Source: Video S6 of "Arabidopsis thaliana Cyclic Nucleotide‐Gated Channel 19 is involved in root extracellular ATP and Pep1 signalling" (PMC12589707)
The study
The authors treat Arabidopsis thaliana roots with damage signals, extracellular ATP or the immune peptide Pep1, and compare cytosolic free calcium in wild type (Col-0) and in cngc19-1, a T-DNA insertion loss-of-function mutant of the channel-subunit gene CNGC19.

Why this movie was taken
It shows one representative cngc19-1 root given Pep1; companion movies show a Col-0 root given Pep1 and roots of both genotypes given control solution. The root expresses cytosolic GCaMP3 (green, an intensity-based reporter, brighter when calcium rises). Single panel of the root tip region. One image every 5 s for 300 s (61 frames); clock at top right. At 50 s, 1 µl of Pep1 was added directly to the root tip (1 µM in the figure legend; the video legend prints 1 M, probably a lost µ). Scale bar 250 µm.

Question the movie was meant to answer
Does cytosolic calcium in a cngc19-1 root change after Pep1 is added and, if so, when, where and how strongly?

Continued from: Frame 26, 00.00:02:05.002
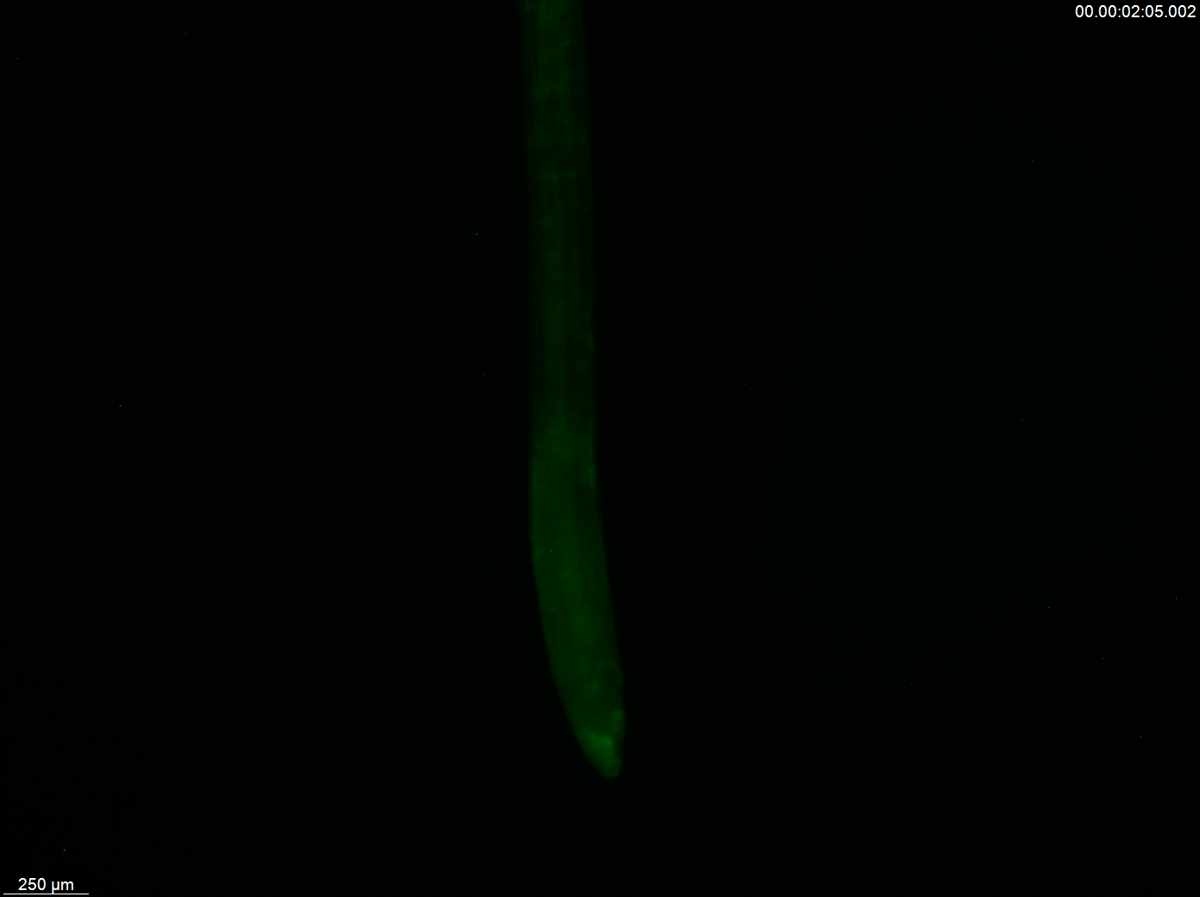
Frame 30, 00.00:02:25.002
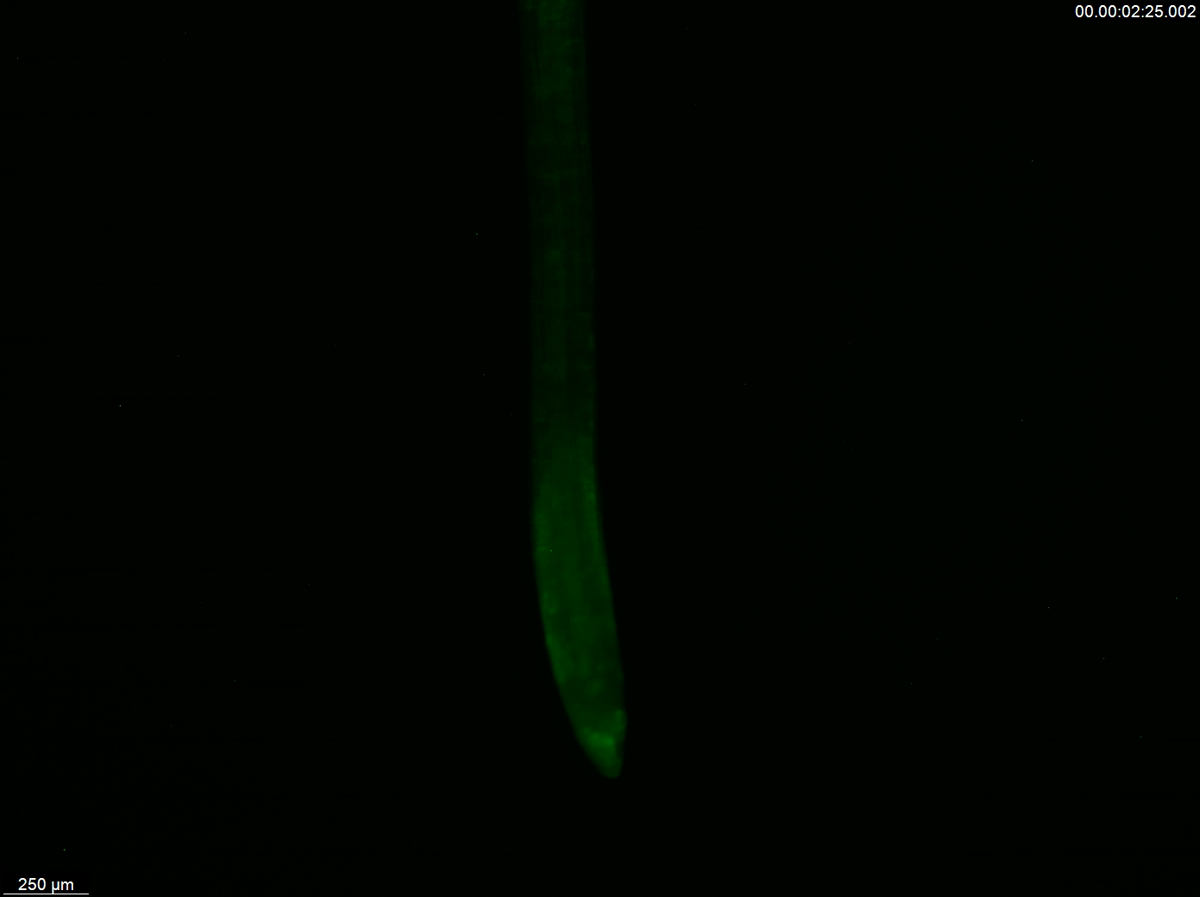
The cngc19-1 root is probably raising cytosolic calcium in outer cells of the transition zone and meristem, likely epidermis and perhaps cortex, 75 to 95 s after Pep1. As the band reaches 0.7 to 0.8 mm behind the tip, its advance gives way to a faster, almost joint rise along the meristem. Cells about 0.9 mm behind the tip stand out on one flank, then the opposite flank brightens tipward, to roughly 300 µm from the tip. Halfway along the meristem the leading flank gains about 60% in GCaMP3, while the centre barely changes. Meanwhile the older root and the shootward part of the band fade, as expected if calcium there is being exported.

The root outline hardly moves and the gain lasts several frames, so a real response is likely, although sharper edge cells leave some room for refocusing. The rise is modest. In the companion Col-0 root, Pep1 lifted the same cells earlier and about twice as far.

The cap gains only slightly although the drop was placed there, so sensitivity or lag probably differs by zone. In both Pep1-treated roots the elongating and transition-zone cells precede the tip. Channels other than CNGC19 could carry this entry.

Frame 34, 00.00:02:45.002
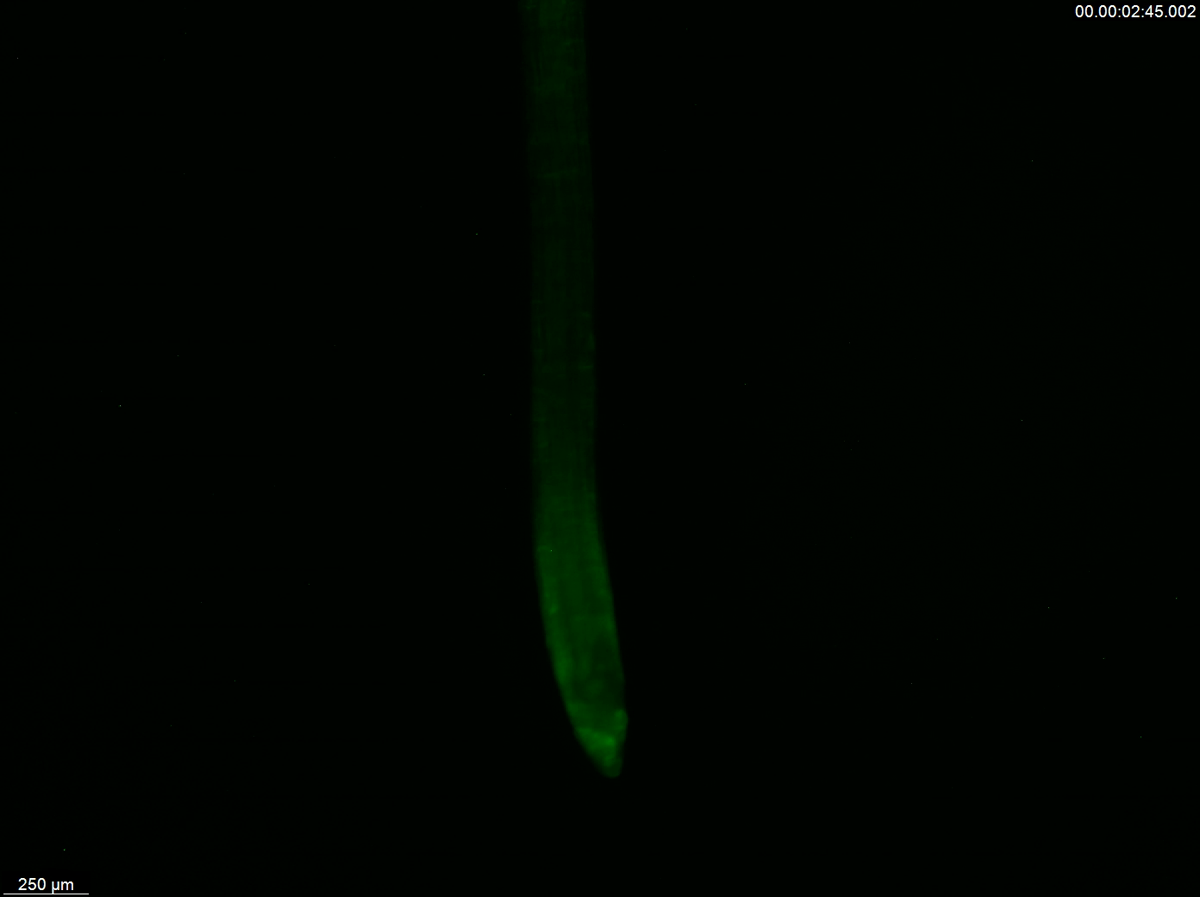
The cngc19-1 root is probably extending its weak calcium rise into the tip, 95 to 115 s after Pep1, while older cells recover. GCaMP3 strengthens first along one flank of the meristem, probably in epidermis or lateral root cap. The opposite flank follows some 15 s later and stays weaker close to the tip. The cap patch widens and its brightest cells gain about 15%, until it meets the leading flank. Meanwhile the shootward limit of the stronger signal retreats nearly 200 µm toward the tip, as expected if pumps and exchangers there now outpace entry.

A staggered response, with each zone having its own lag, or slow cell-to-cell spread could produce this order. Diffusion of peptide from the tip alone would predict the reverse. Channels other than CNGC19 could supply the entry. The outline stays nearly still and a small spot on the flank remains sharp, which favours calcium over refocusing. The companion cngc19-1 root given dilute NaCl had a similar advancing band, but it faded in the upper meristem. This spread through the lower meristem to the cap is therefore a better candidate for a Pep1 effect than the earlier stages.

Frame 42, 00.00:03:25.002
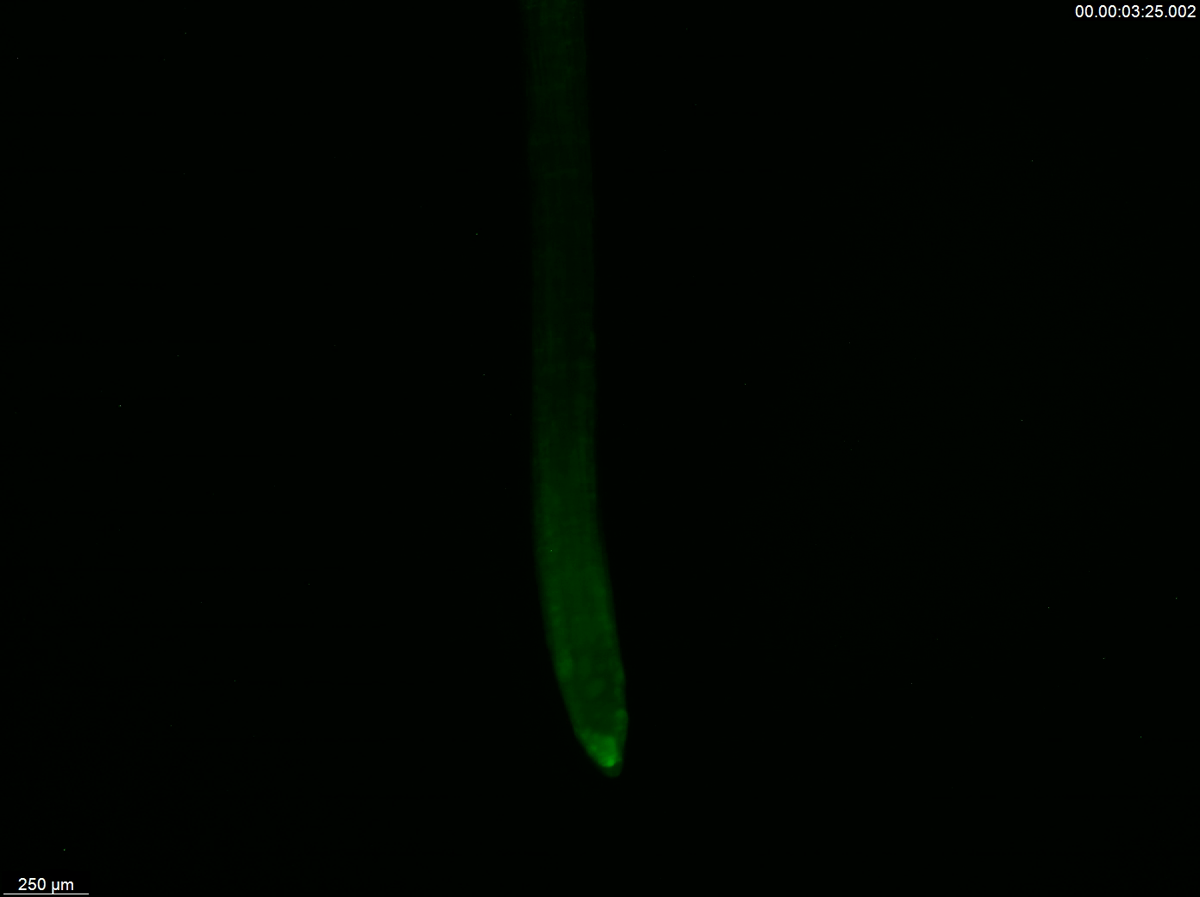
The cngc19-1 root is probably shifting its weak calcium activity into the cap, 115 to 155 s after Pep1, while the meristem recovers unevenly. The flank that led falls gradually, as expected if pumps and exchangers there now outpace entry. The opposite flank keeps rising near the tip until about 3:05, so the two sides run on different schedules.

The cap's broad band first fills in toward the apex while its brightest cells stay put. Then, within about 10 s, a compact group of cells roughly 60 µm nearer the apex brightens by more than half and becomes the strongest point. The outermost cap stays dim, perhaps because those cells express little reporter, hold little cytoplasm or do not respond.

Gradual filling followed by an abrupt local rise does not look like a wave passing at steady speed. Cells that cross a threshold separately, or a slow relay that triggers each in turn, would fit. Either requires entry or store release that does not need CNGC19. The outline barely moves while one zone fades and another strengthens, so uniform bleaching cannot explain it, although a slight tilt through focus remains possible.

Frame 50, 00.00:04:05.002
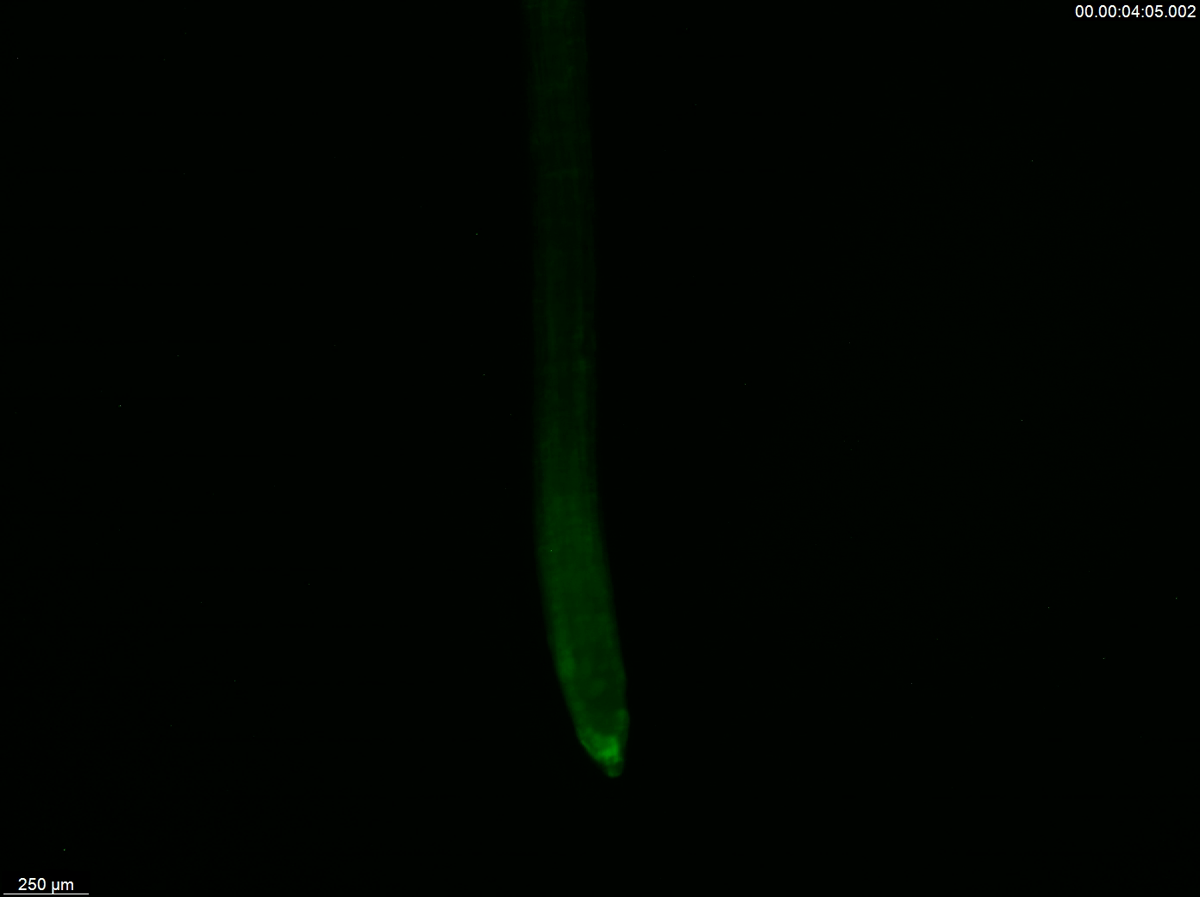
The cngc19-1 root cap is probably still changing calcium cell by cell, 155 to 195 s after Pep1, rather than passing on one steady wave. The compact GCaMP3 focus near the apex brightens a little more to about 3:35, then spreads into a broader patch and fades, as expected if pumps and exchangers there now outpace entry. Meanwhile cap cells about 25 µm shootward become the brightest, and the outermost cap gains a weak signal.

The outermost gain could continue the tipward progression, but the shootward shift does not fit a simple one-way relay; staggered or repeated transients in individual cells fit better. The outermost cells evidently carry some reporter, so the earlier idea that they cannot respond or report is weakened.

The meristem flanks ease further while its interior holds nearly steady, and in the older root faint inner files show through a dim background, with little overall change. Sharper cap edges keep a focus change possible. Any activity surviving without CNGC19 remains weak and local.

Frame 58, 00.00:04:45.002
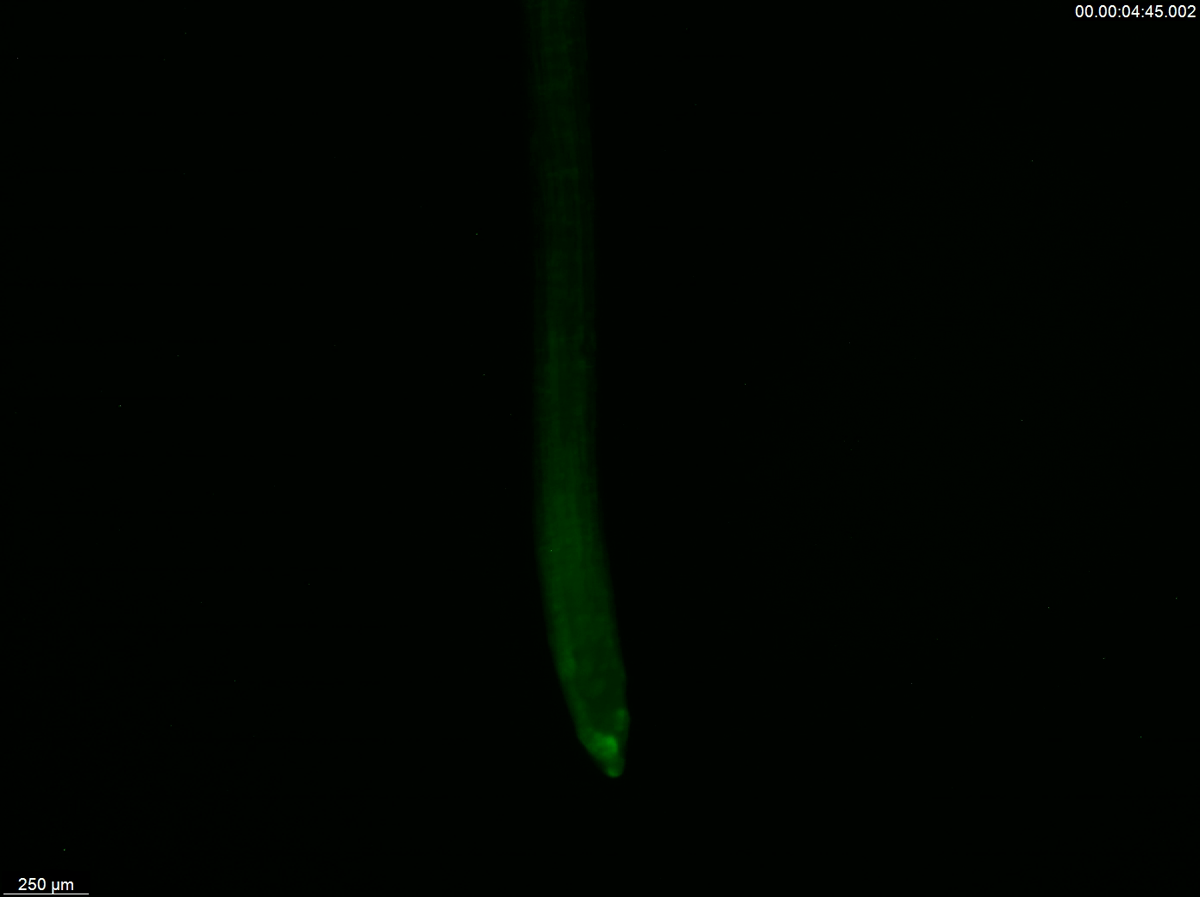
The cngc19-1 root is probably letting calcium subside across most of its tip, 195 to 235 s after Pep1, while a few outermost cap cells continue to gain it. GCaMP3 falls slightly in the brightest cap cells and along the meristem flank, as expected if pumps and exchangers now outpace entry. What remains of the cap maximum sits about 35 µm further shootward. Meanwhile the apex strengthens by about a third into a small, separate focus.

Cap activity therefore moves both ways at once, which supports staggered transients in individual cells over a single tipward relay. The apical gain also argues against bleaching alone. However, the cap edge has softened on one side, so a slight tilt through focus could contribute to this exchange.

The elongating and older root, from roughly 0.9 to 1.6 mm behind the tip, gains up to about 20%, mainly in its central files. A slow renewed calcium rise there is possible, but inner files coming into focus would look the same, and no front leads from the cap to it. Any entry that does not need CNGC19 remains weak.

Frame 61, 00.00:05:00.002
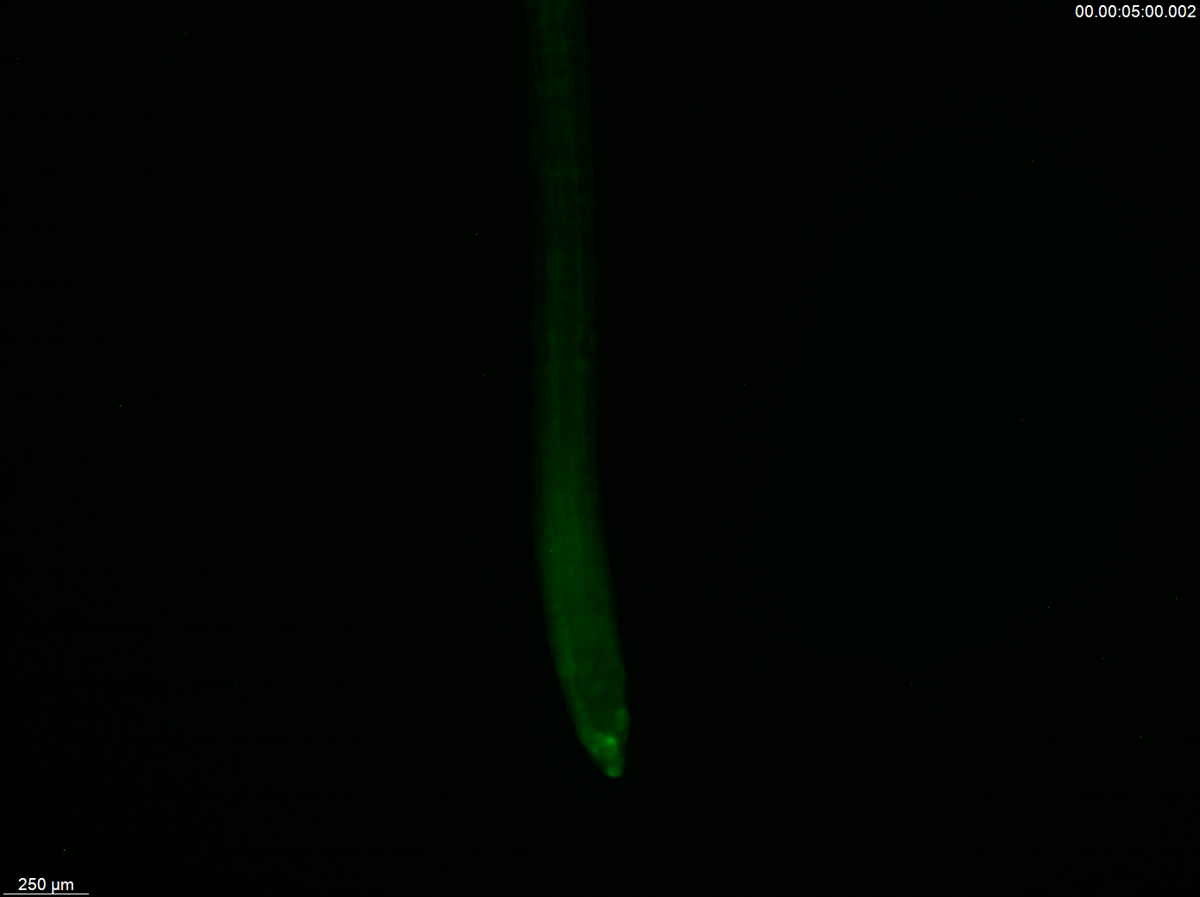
The cngc19-1 root ends the recording, 250 s after Pep1, with calcium probably subsiding in most of the cap while one or a few cells stay high. Over the last 15 s the broad cap patch dims progressively, leaving a compact GCaMP3 spot about 25 µm across on its shootward side. The apical focus strengthens slightly and spreads. Neighbouring cells parting this way fits staggered transients, with pumps and exchangers clearing calcium from each cell on its own schedule. Slightly crisper cap detail means a small focus change could also help isolate the spot.

The meristem flank eases a little further, and the elongating and older root holds its faint gain. Overall, this root gave a brief early rise in the older root, a weak band that moved slowly tipward, and then patchy activity in the cap. The companion roots suggest that the first two stages can follow an added drop without Pep1. The spread through the lower meristem and the late cap activity, also seen in the Col-0 root given Pep1, are better candidates for the peptide's effect. None of this entry needs CNGC19, but the meristem rise is weaker and later than in the Col-0 root.

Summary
Pep1 is known to act through PEPR receptors, which open calcium channels; pumps and exchangers then restore the low resting level. Until Pep1 arrives at 0:50, this cngc19-1 root stays near rest in the cap and meristem, while its older part loses GCaMP3 signal, probably partly through focus. The drop bends the root by 0:55 and lowers the meristem signal by 10 to 25%, an effect of movement or liquid rather than of calcium. The older root brightens about threefold by 1:00 and fades by 1:20, oldest part first.

A band left about 1.2 mm behind the tip then moves tipward at roughly 7 µm/s, while the older root makes a second, weaker rise that peaks near 2:05. From about 2:10 to 2:25 the transition zone and meristem brighten, mostly in outer cells, and the meristem peaks near 2:45 to 3:00. The cap follows from 2:25. An apical group of its cells flares between 3:15 and 3:35. Cap cells then change separately: by 5:00 one compact spot and the outermost apex are bright while their neighbours have dimmed.

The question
Mostly yes, with doubt about cause. Cytosolic calcium in this root very probably changes after Pep1, in an ordered but weak sequence: older root at 1:00, a tipward band from 1:15, meristem at 2:10 to 3:00, cap from 2:25 with its strongest signal near 3:35. The meristem rises about 1.7-fold above its level just after the drop. The 2:05 and 2:45 frames show this best, and 3:15 against 3:35 shows the cap.

The Col-0 root given Pep1 runs through the same sequence. Its meristem rises about threefold and roughly 40 s sooner, so loss of CNGC19 fits a weakened, delayed response rather than an absent one. Control solution produced no such tipward band in either genotype. However, a cngc19-1 root given dilute NaCl showed the early rise and the band, which faded in the upper meristem, without the late cap flare. The early stages may therefore be a response to the drop; the lower meristem and cap are better candidates for Pep1. These are single roots, and focus and the sagging baseline limit the sizes.

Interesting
1. The activity moves tipward, although Pep1 was applied at the tip. The slow band, then a nearly joint rise of the meristem, suggests relay or graded lags in the elongating root, followed by a zone with one shared lag. I am confident of the order, which recurs in the Col-0 root, and less so of its cause. A ratiometric reporter, with drops of Pep1, NaCl and control solution at the tip or farther back, would separate peptide from touch.

2. Neighbouring cap cells brighten and fade independently between 3:15 and 5:00; the outermost apex goes from dim to bright. Each cell may have its own threshold and clearance. I am fairly confident of the pattern, less that focus plays no part. Single-cell confocal traces, with and without channel blockers such as lanthanum, would test this.

3. The meristem flank on the convex side of the bent root leads the other by about 15 s and stays brighter near the tip. Stretch might add to the response, as bending raises calcium on the convex side in other work, usually within seconds. This is a guess; the long lag argues against it. Bending roots in either direction, with control solution or Pep1, would test it.

